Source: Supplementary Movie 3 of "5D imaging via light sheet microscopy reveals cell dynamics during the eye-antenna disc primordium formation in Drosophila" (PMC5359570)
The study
The authors film living Drosophila embryos (stages 13 to 16) by dual-illumination light sheet microscopy and track the cells of the eye-antenna disc primordium (EADP), which later forms the adult eyes, antennae and head capsule.

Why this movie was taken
It compares the paths of two sets of EADP cells in one embryo. en-GAL4 drives nuclear H2B-RFP (magenta, engrailed pattern); CD-GFP (green) reports an eye gone enhancer that marks the EADP. Computer-drawn surfaces mark tracked cells: yellow, EECs (EADP-engaged en-expressing cells); orange, EECs that also express CD-GFP; green, cells with CD-GFP only. Lines are trajectories coloured by time, cyan (126 min) to yellow (276 min); thicker lines belong to CD-only cells that turned on CD-GFP before 138 min. Single panel, 3D rendering of the dorsal head region, seen from the dorsal side, anterior left. The final frame shows surfaces and tracks without the magenta signal. One stack every 3 min, 25 °C; printed clock starts at 126 min of observation. Grid 20 µm.

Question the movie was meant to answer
How do CD-only cells move compared with EECs over this period?

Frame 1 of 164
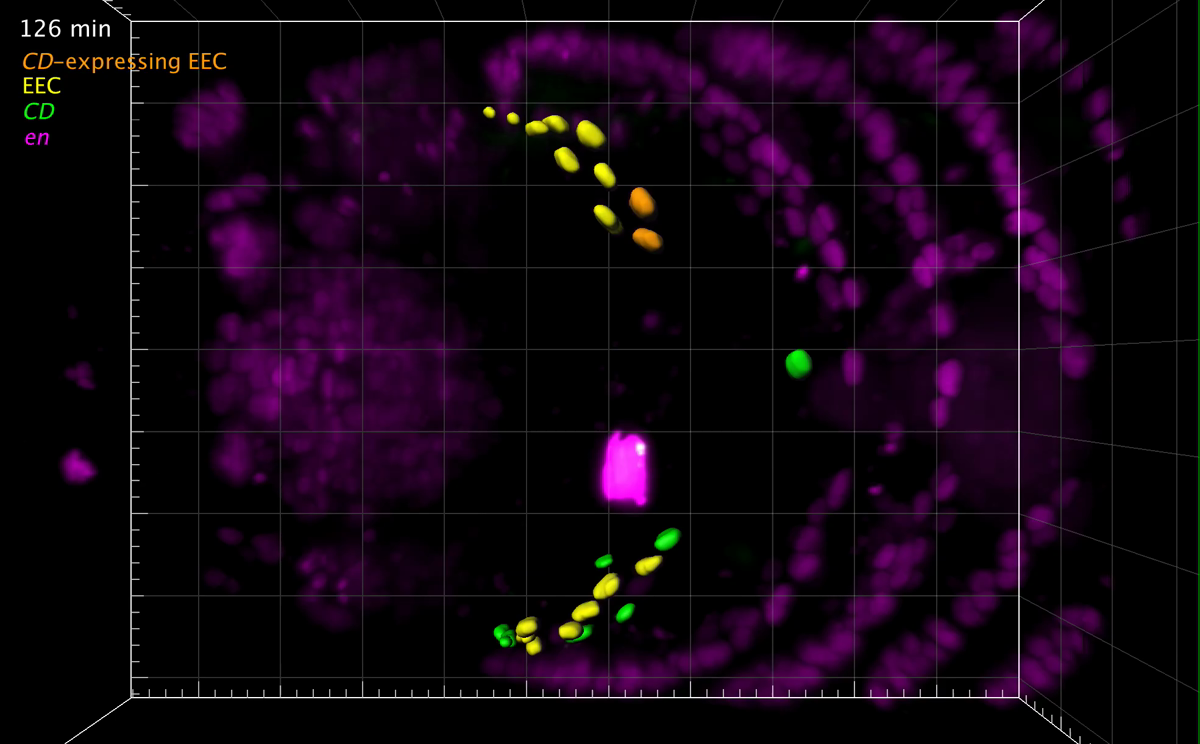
The eye-antenna disc primordium (EADP) is a paired patch of embryonic head ectoderm that will produce the fly's eyes, antennae and head capsule. Through stages 13 to 16, it is carried along as head involution folds head tissue into the embryo. Engrailed normally marks posterior compartments, so en-driven H2B-RFP labels nuclei of known segmental identity. CD-GFP instead reports eye gone enhancer activity, an EADP marker. Tracking both asks whether CD-only cells travel with the EECs as one sheet or reach the primordium by separate routes.

At 126 min the EECs form a short oblique row on each side of the dorsal head, with its inner end nearer the midline and farther back. Behind them lie arched en stripes; in the authors' Supplementary Movie 2 of the same embryo, the nearest is the dorsal ridge and the next is T1. CD expression is still sparse: two EECs at the inner end of one row already express it, whereas the other row is interspersed with several CD-only cells and shows no CD-positive EEC here. That left-right difference is unreliable, because Supplementary Movie 2 draws two CD-positive EECs in that row at the same minute. A lone CD-only cell sits near the midline, well behind both rows, so the CD-only cells do not all start together. No trajectories have accumulated, so this arrangement is the baseline.

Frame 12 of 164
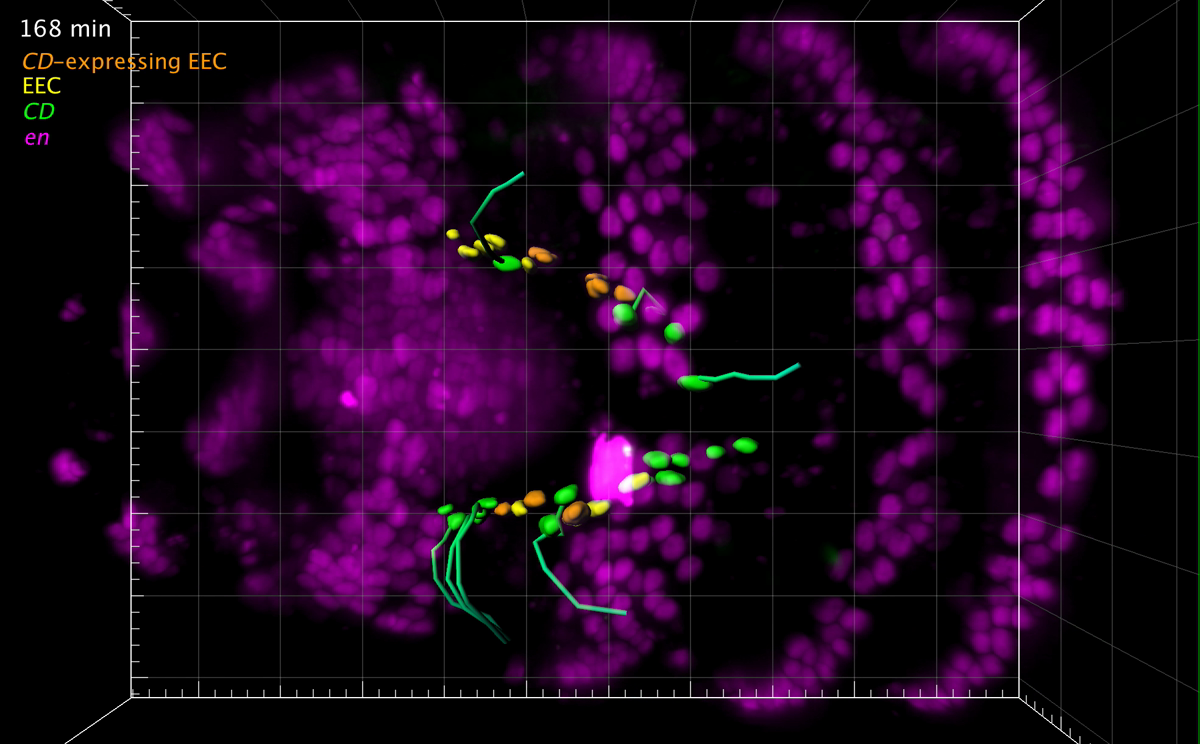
The dorsal ridge sweeps forward over the EADP in this interval, so the primordium is becoming internal. Its en stripe starts behind the EEC rows, overlaps them by about 138-150 min and reaches their front ends by 162 min, when the authors' Supplementary Movie 2 calls the EECs completely invaginated. Laterally it travels roughly 100 µm in 42 min, far more than the forward movement of the cells beneath, so the cells are overridden and not simply carried with it. The stripe now over the rear of the files is the next one, T1.

Meanwhile both EADP halves gather toward the dorsal midline, and the two oblique EEC rows swing into near-longitudinal files. The lateral CD-only cells with early tracks first move forward, then hook sharply inward to lie among the EECs, so they seem to share the folding of that sheet rather than crawl through it. The lone posterior cell takes another route, moving almost straight forward by roughly 25 µm to the rear of its file.

CD expression spreads: by 132 min CD-positive EECs are drawn in both rows, and new CD-only cells extend both files posteriorly. They probably switched on CD there, though reporter maturation and detection limits may delay their appearance.

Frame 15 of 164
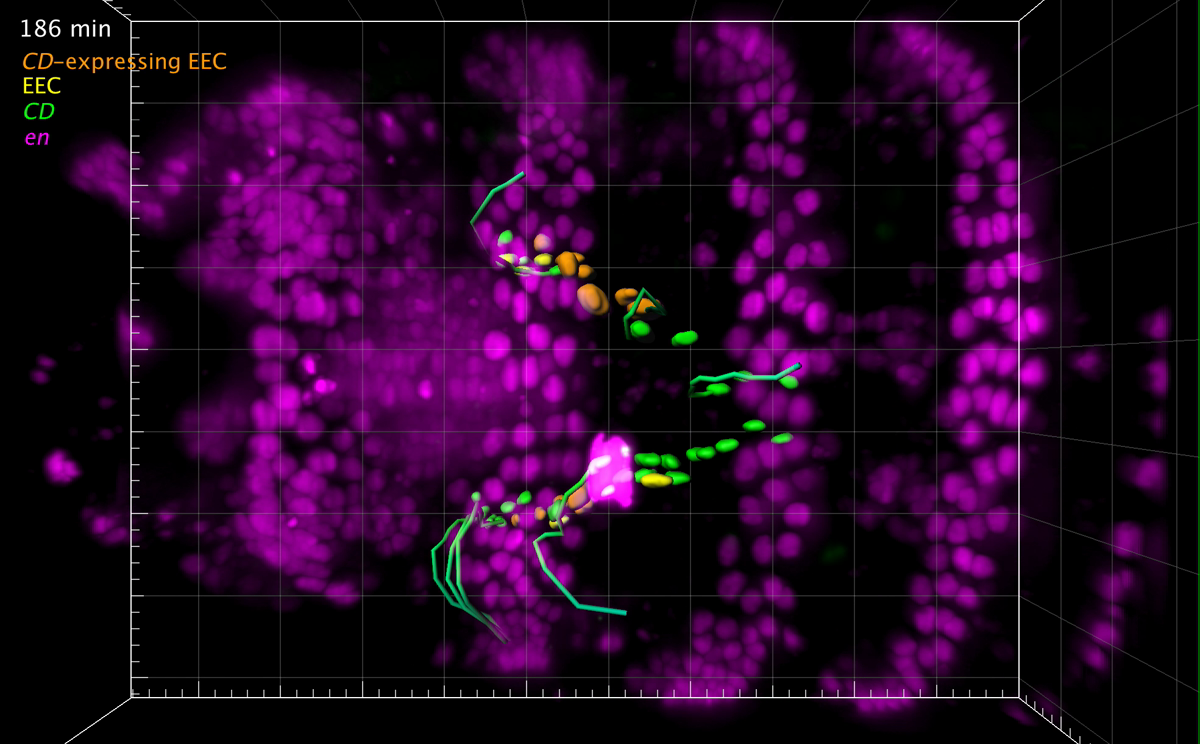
The EADP, already overridden by the dorsal ridge, now reverses: the surface ectoderm continues forward while the primordium beneath it starts backward. The en stripes advance roughly 20-30 µm, and the halves of the two nearest the EADP now meet across the midline, consistent with dorsal closure. The front ends of both EADP files instead slip back about 10 µm, and the nuclei of the T1 stripe now veil their EECs and CD-only cells, as expected if those cells lie deeper.

EECs and neighbouring CD-only cells retreat together, supporting shared tissue movement. The lone early CD-only cell first stalls, then doubles back slightly. Forward drag from the overlying stripes therefore cannot explain the retreat; a pull or push acting on the deeper sheet during head involution is more likely, although the movie does not show it.

More CD-only cells appear at the rear of both files, probably through continuing enhancer activation, although later detection could also add them.

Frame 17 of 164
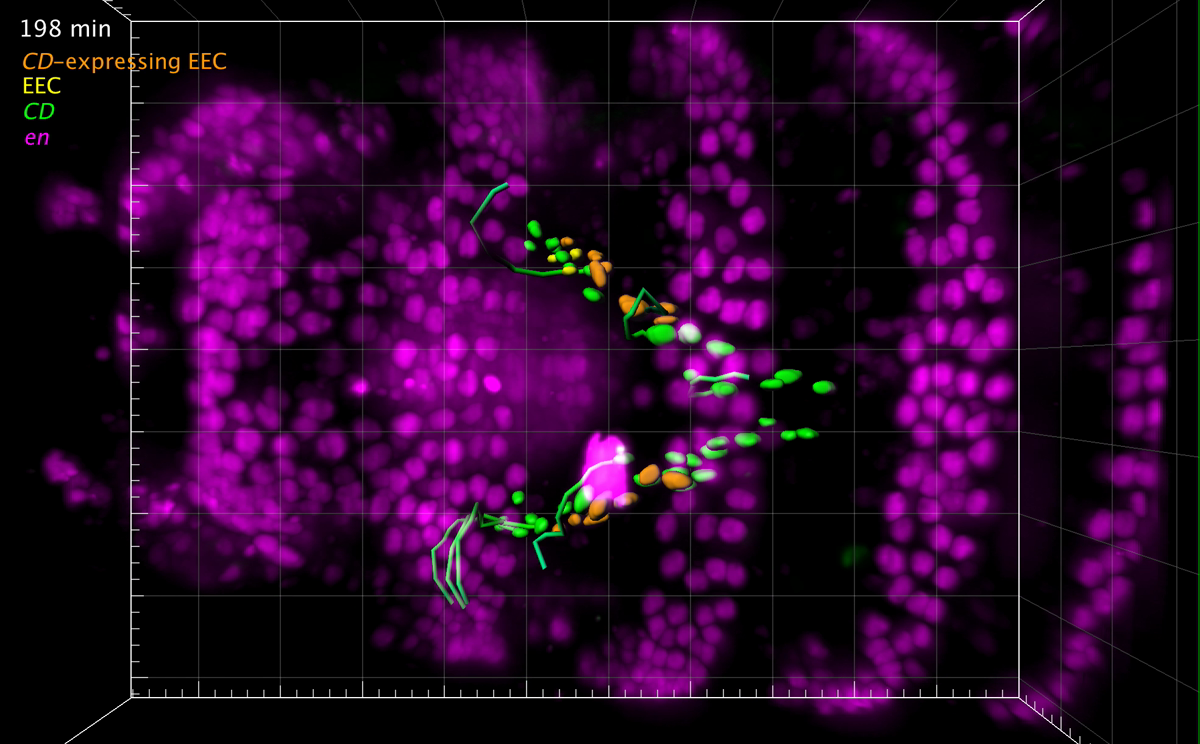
The fold keeps sliding forward over the EADP, in line with the EADP lying deeper. In 12 min the en stripe that had veiled the front EECs has passed ahead of them, leaving them uncovered, while the next stripe advances about 13 µm and now veils the rear CD-only cells. Beneath it, the front of both files slips back another 5–10 µm. CD-only cells that hooked inward earlier now run backward beside the EECs, and the lone early CD-only cell edges back too, so both populations now share a direction after arriving by different routes. A common pull on one connected sheet, probably from head involution, explains this better than individual migration. The older path segments are being dropped, so shorter tracks do not mean slower cells.

An EEC midway along one file becomes CD-positive by 192 min, and no CD-negative EEC is visible in that file at 198 min, whereas a few remain at the front of the other. CD-only cells also extend farther back, through rearward movement, new enhancer activity or both.

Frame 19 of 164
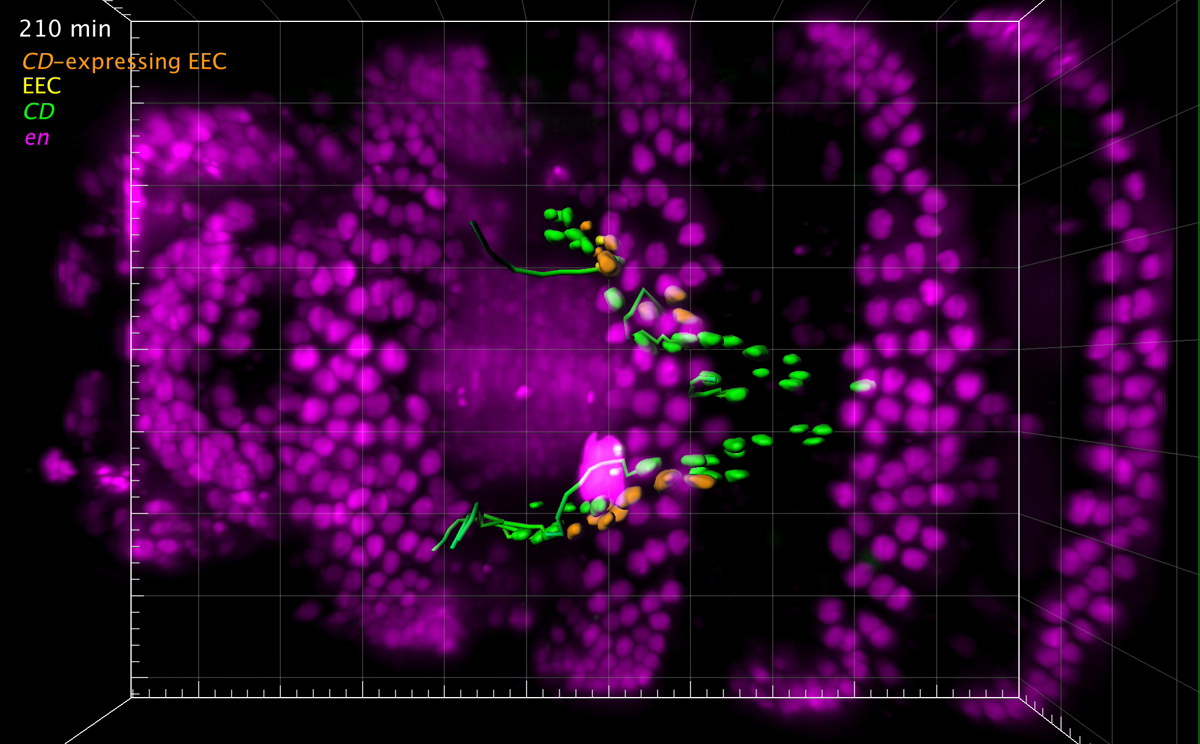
The surface ectoderm keeps sliding forward over the EADP. The en stripes over the primordium advance roughly 12-18 µm in 12 min, with little sign of slowing. The stripe that veiled the rear CD-only cells has passed ahead of them and now veils the rear EECs, and the following one is just reaching the hindmost CD-only cell. At the front of the head, the foremost en band, which is continuous in time with the dorsal ridge, comes to rest at the midline at about 204 min, and the T1 band closes in on it from behind. The leading edge of the fold has therefore probably reached its limit while the ectoderm behind it is still arriving.

Underneath, EECs and neighbouring CD-only cells again move back together, but only about 4-9 µm, as does the lone early CD-only cell. The front of one file shifts farthest and packs more tightly, so the EADP is probably deforming as it is pulled back, not moving as a rigid block.

Almost all EECs are now CD-positive, with at most one or two exceptions at the front of that file. More CD-only cells also appear at the rear of both files, lengthening the primordium, probably through continued enhancer activation as well as displacement.

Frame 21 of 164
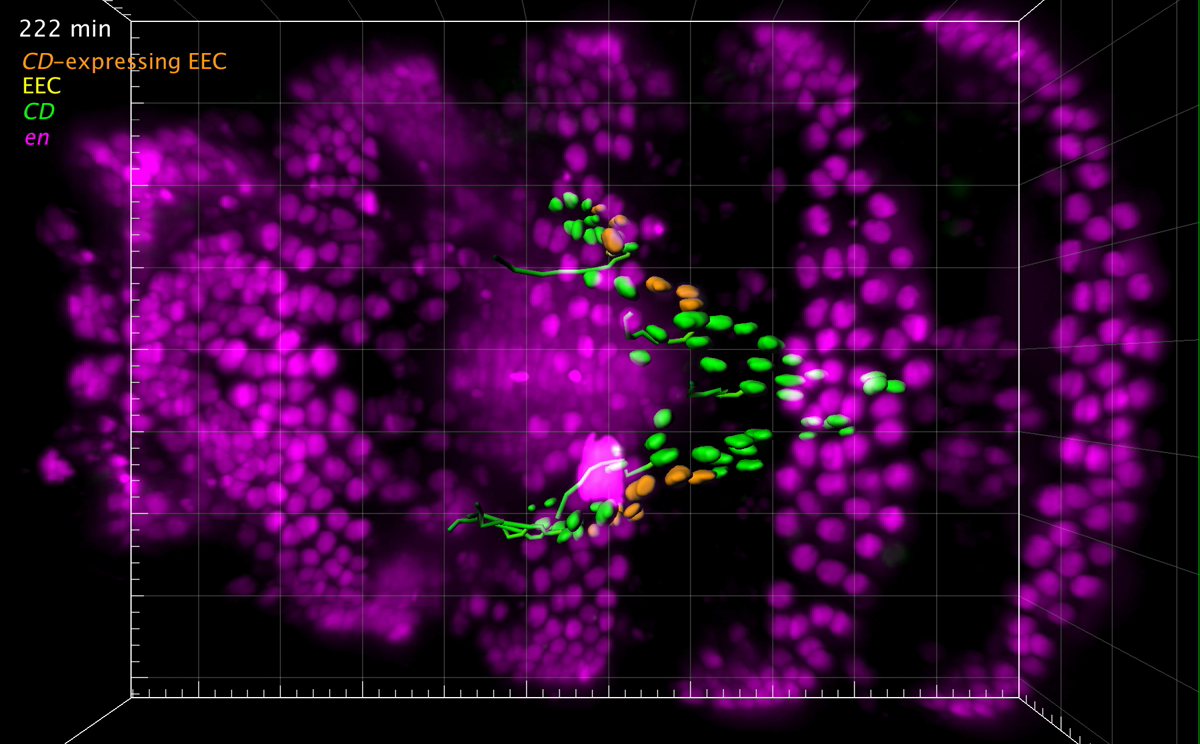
The ectoderm keeps sliding forward over the EADP, while most of the deeper sheet slows. The two en stripes nearest the EADP again advance about 15-18 µm in 12 min. At the front of the head, T1 catches up with the stationary dorsal-ridge band and the gap between them closes at the midline, so ectoderm is gathering behind a fold edge that has stopped. Most EECs and the lone early CD-only cell shift back only about 1-3 µm, whereas the front of one file and the lateral early CD-only cell of the other still move about 5-6 µm. The slowing is therefore uneven, and the fronts continue to compact against a slower rear. That fits a backward pull meeting resistance, though the cause is not visible.

The stripe that veiled the rear EECs now lies over the front lateral cells, and the next veils the hindmost CD-only cells. New CD-only cells appear at the rear and, by 222 min, between the files. The CD-positive domain is therefore spreading medially, probably by new enhancer activity, because cells already tracked moved too little to fill this space. At most one CD-negative EEC remains, half hidden at the front of one file.

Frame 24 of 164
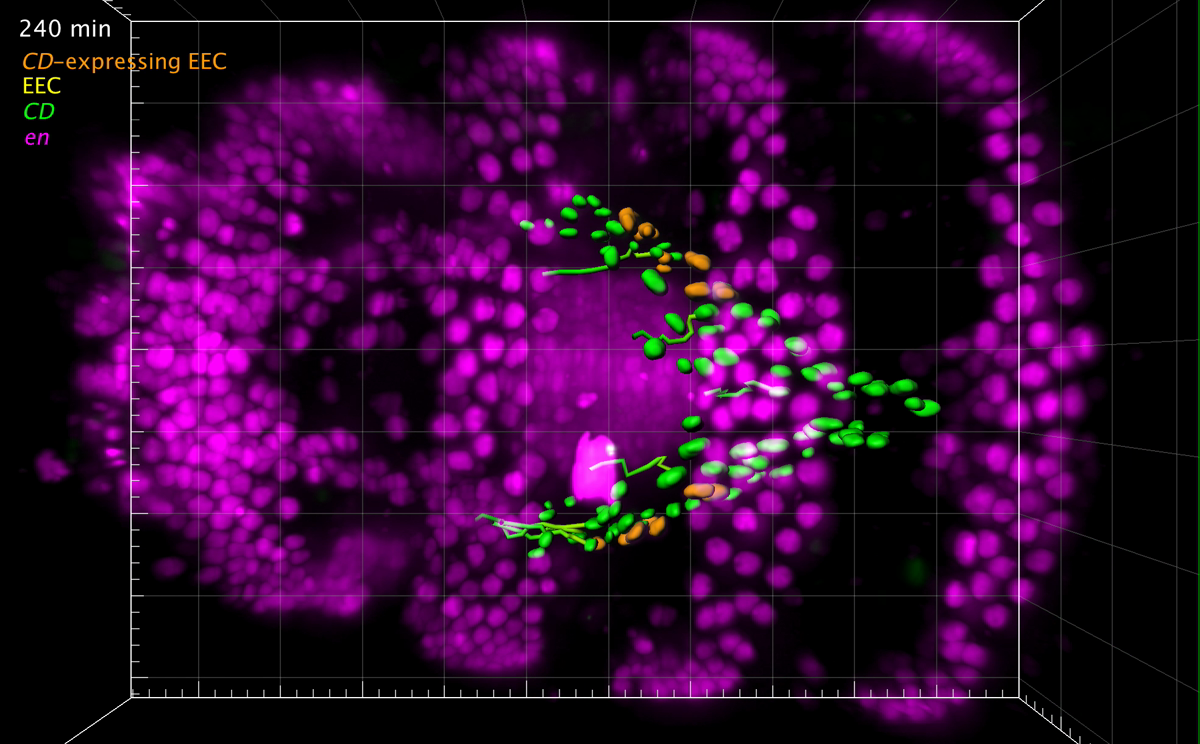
The EADP gradually regains its backward speed while the ectoderm still slides forward over it, so the slowing by 222 min was not lasting resistance. The rear EECs of one file move back about 2 µm by 228 min and a further 5 µm by 240 min; those of the other file cover only about 3-4 µm in all. The lone early CD-only cell holds almost still until 228 min, then moves back about 8 µm. The lateral early CD-only cell never really stops, covering about 11 µm, while the middle one shifts mainly outward for several minutes. Cells thus slow and speed up at different times, which fits a deforming tissue under an uneven pull better than one rigid sheet that stops and restarts, though the force itself is not visible.

The en stripes advance roughly 18-20 µm in 18 min, slightly slower than before. The stripe that veiled the hindmost CD-only cells now reaches the rear EECs, uncovering the primordium's tail. The last visible CD-negative EEC, present at 228 min, is gone by 234 min, so it has probably switched on CD. More CD-only cells fill in at the tail, and the files form a V whose two arms converge near the midline. New CD-only cells also appear at the front of one file, so continuing enhancer activation, or later detection, probably adds them.

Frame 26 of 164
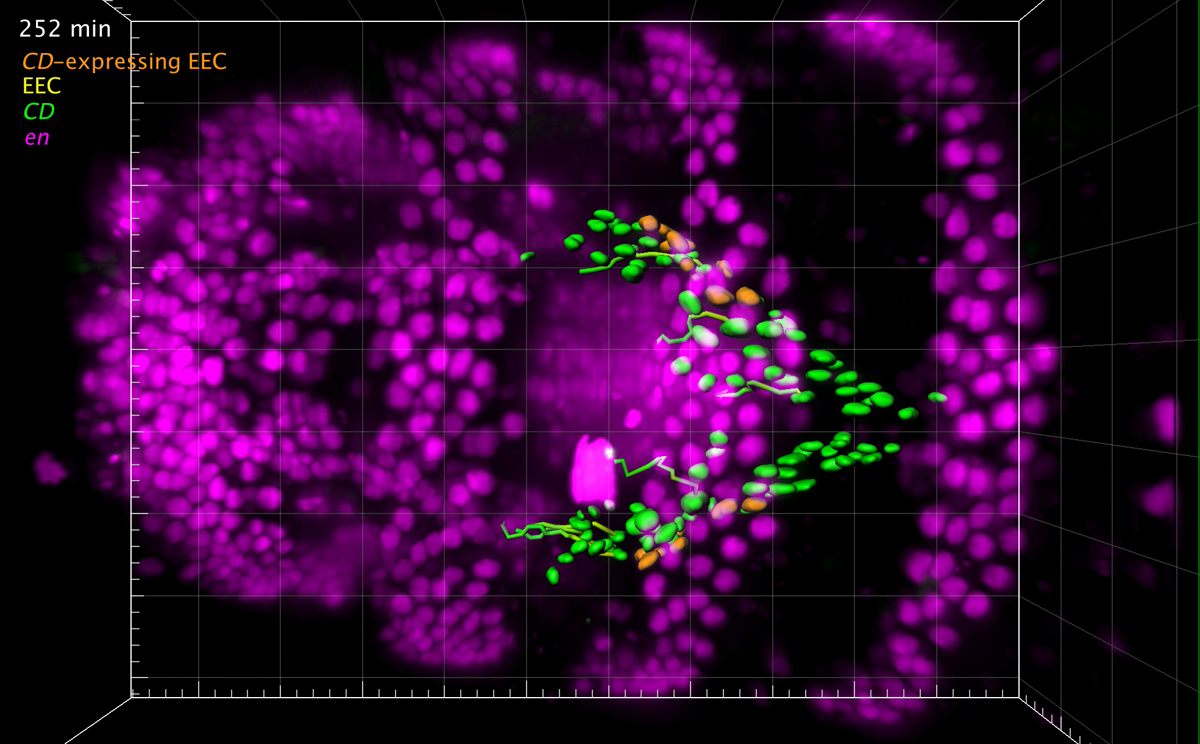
The EADP continues steadily backward beneath the forward-moving ectoderm, so its gain in speed by 240 min is sustained. EECs on both sides shift back about 4-8 µm in 12 min, and their early CD-only neighbours move roughly 4-8 µm. The lone early CD-only cell, which arrived by a different route, covers a similar 4-5 µm. Shared direction and similar speed favour mechanical coupling within the head-involution fold, although co-movement alone cannot exclude coordinated migration.

The en stripes now advance only about 8-12 µm, so the surface ectoderm is probably slowing even though the EADP is not. As the stripe passes forward, it uncovers more of the CD-only tail, while the next stripe reaches the hindmost CD-only cell. One file also shifts laterally by a few micrometres, more at its front than its rear, so the V opens slightly there and the sheet is still deforming. The CD-only arms remain distinct near the midline, with no clear fusion.

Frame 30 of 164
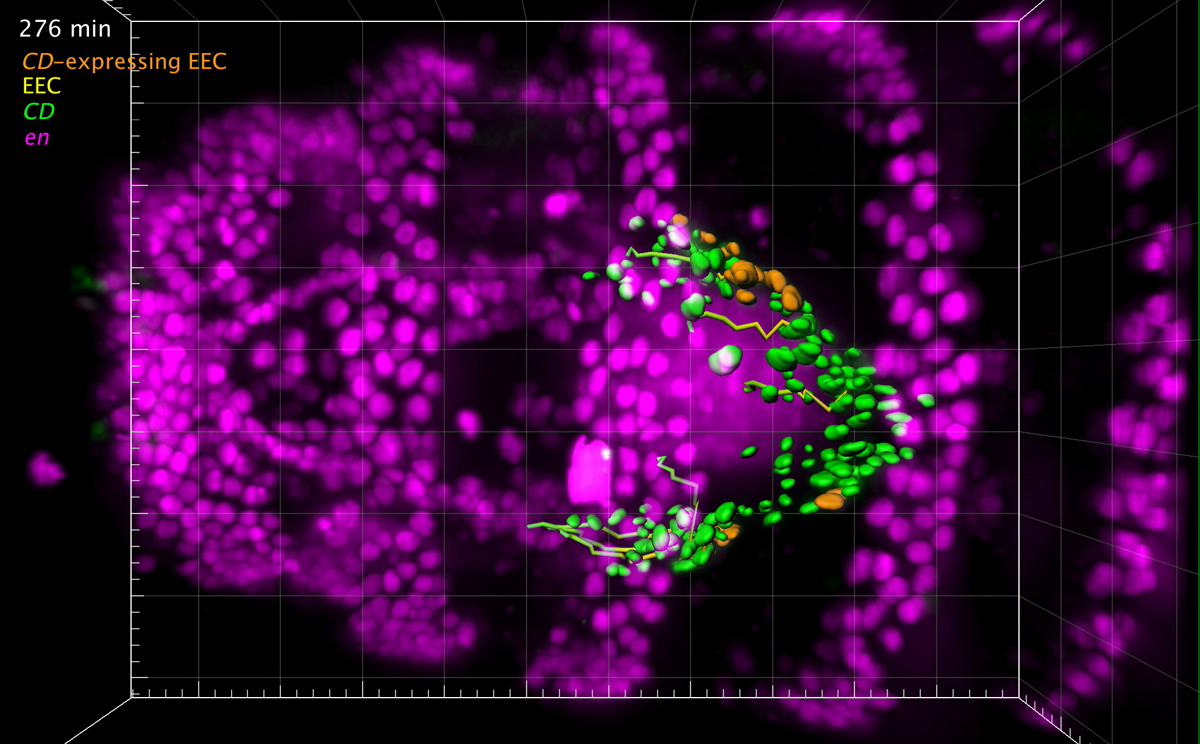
The two EADP halves now join in projection across the dorsal midline while the primordium shortens from front to back, so the narrow V becomes a rounded arc. CD-only cells close most of the gap between the arms by 258 min and then form a continuous band, probably through crowding plus new enhancer activity; contact at the same depth is not proven.

By 276 min, most tracked EECs and the early CD-only cells, including the lone one, have moved back about 8-15 µm. In one half the two rearmost EECs move much faster, about 24 µm, so their gap from the other EECs widens from roughly 11 to 25 µm: they are separating from their group and entering the CD-only rear. The hindmost CD-only cells hold still or edge forward, so my picture of the whole EADP moving back as one sheet was too simple: EECs and nearby CD-only cells converge on a nearly stationary tail. Something probably anchors or blocks that tail, but the movie does not show what.

The en stripes still advance, about 16-19 µm in 24 min, and the next one begins to veil the tail.

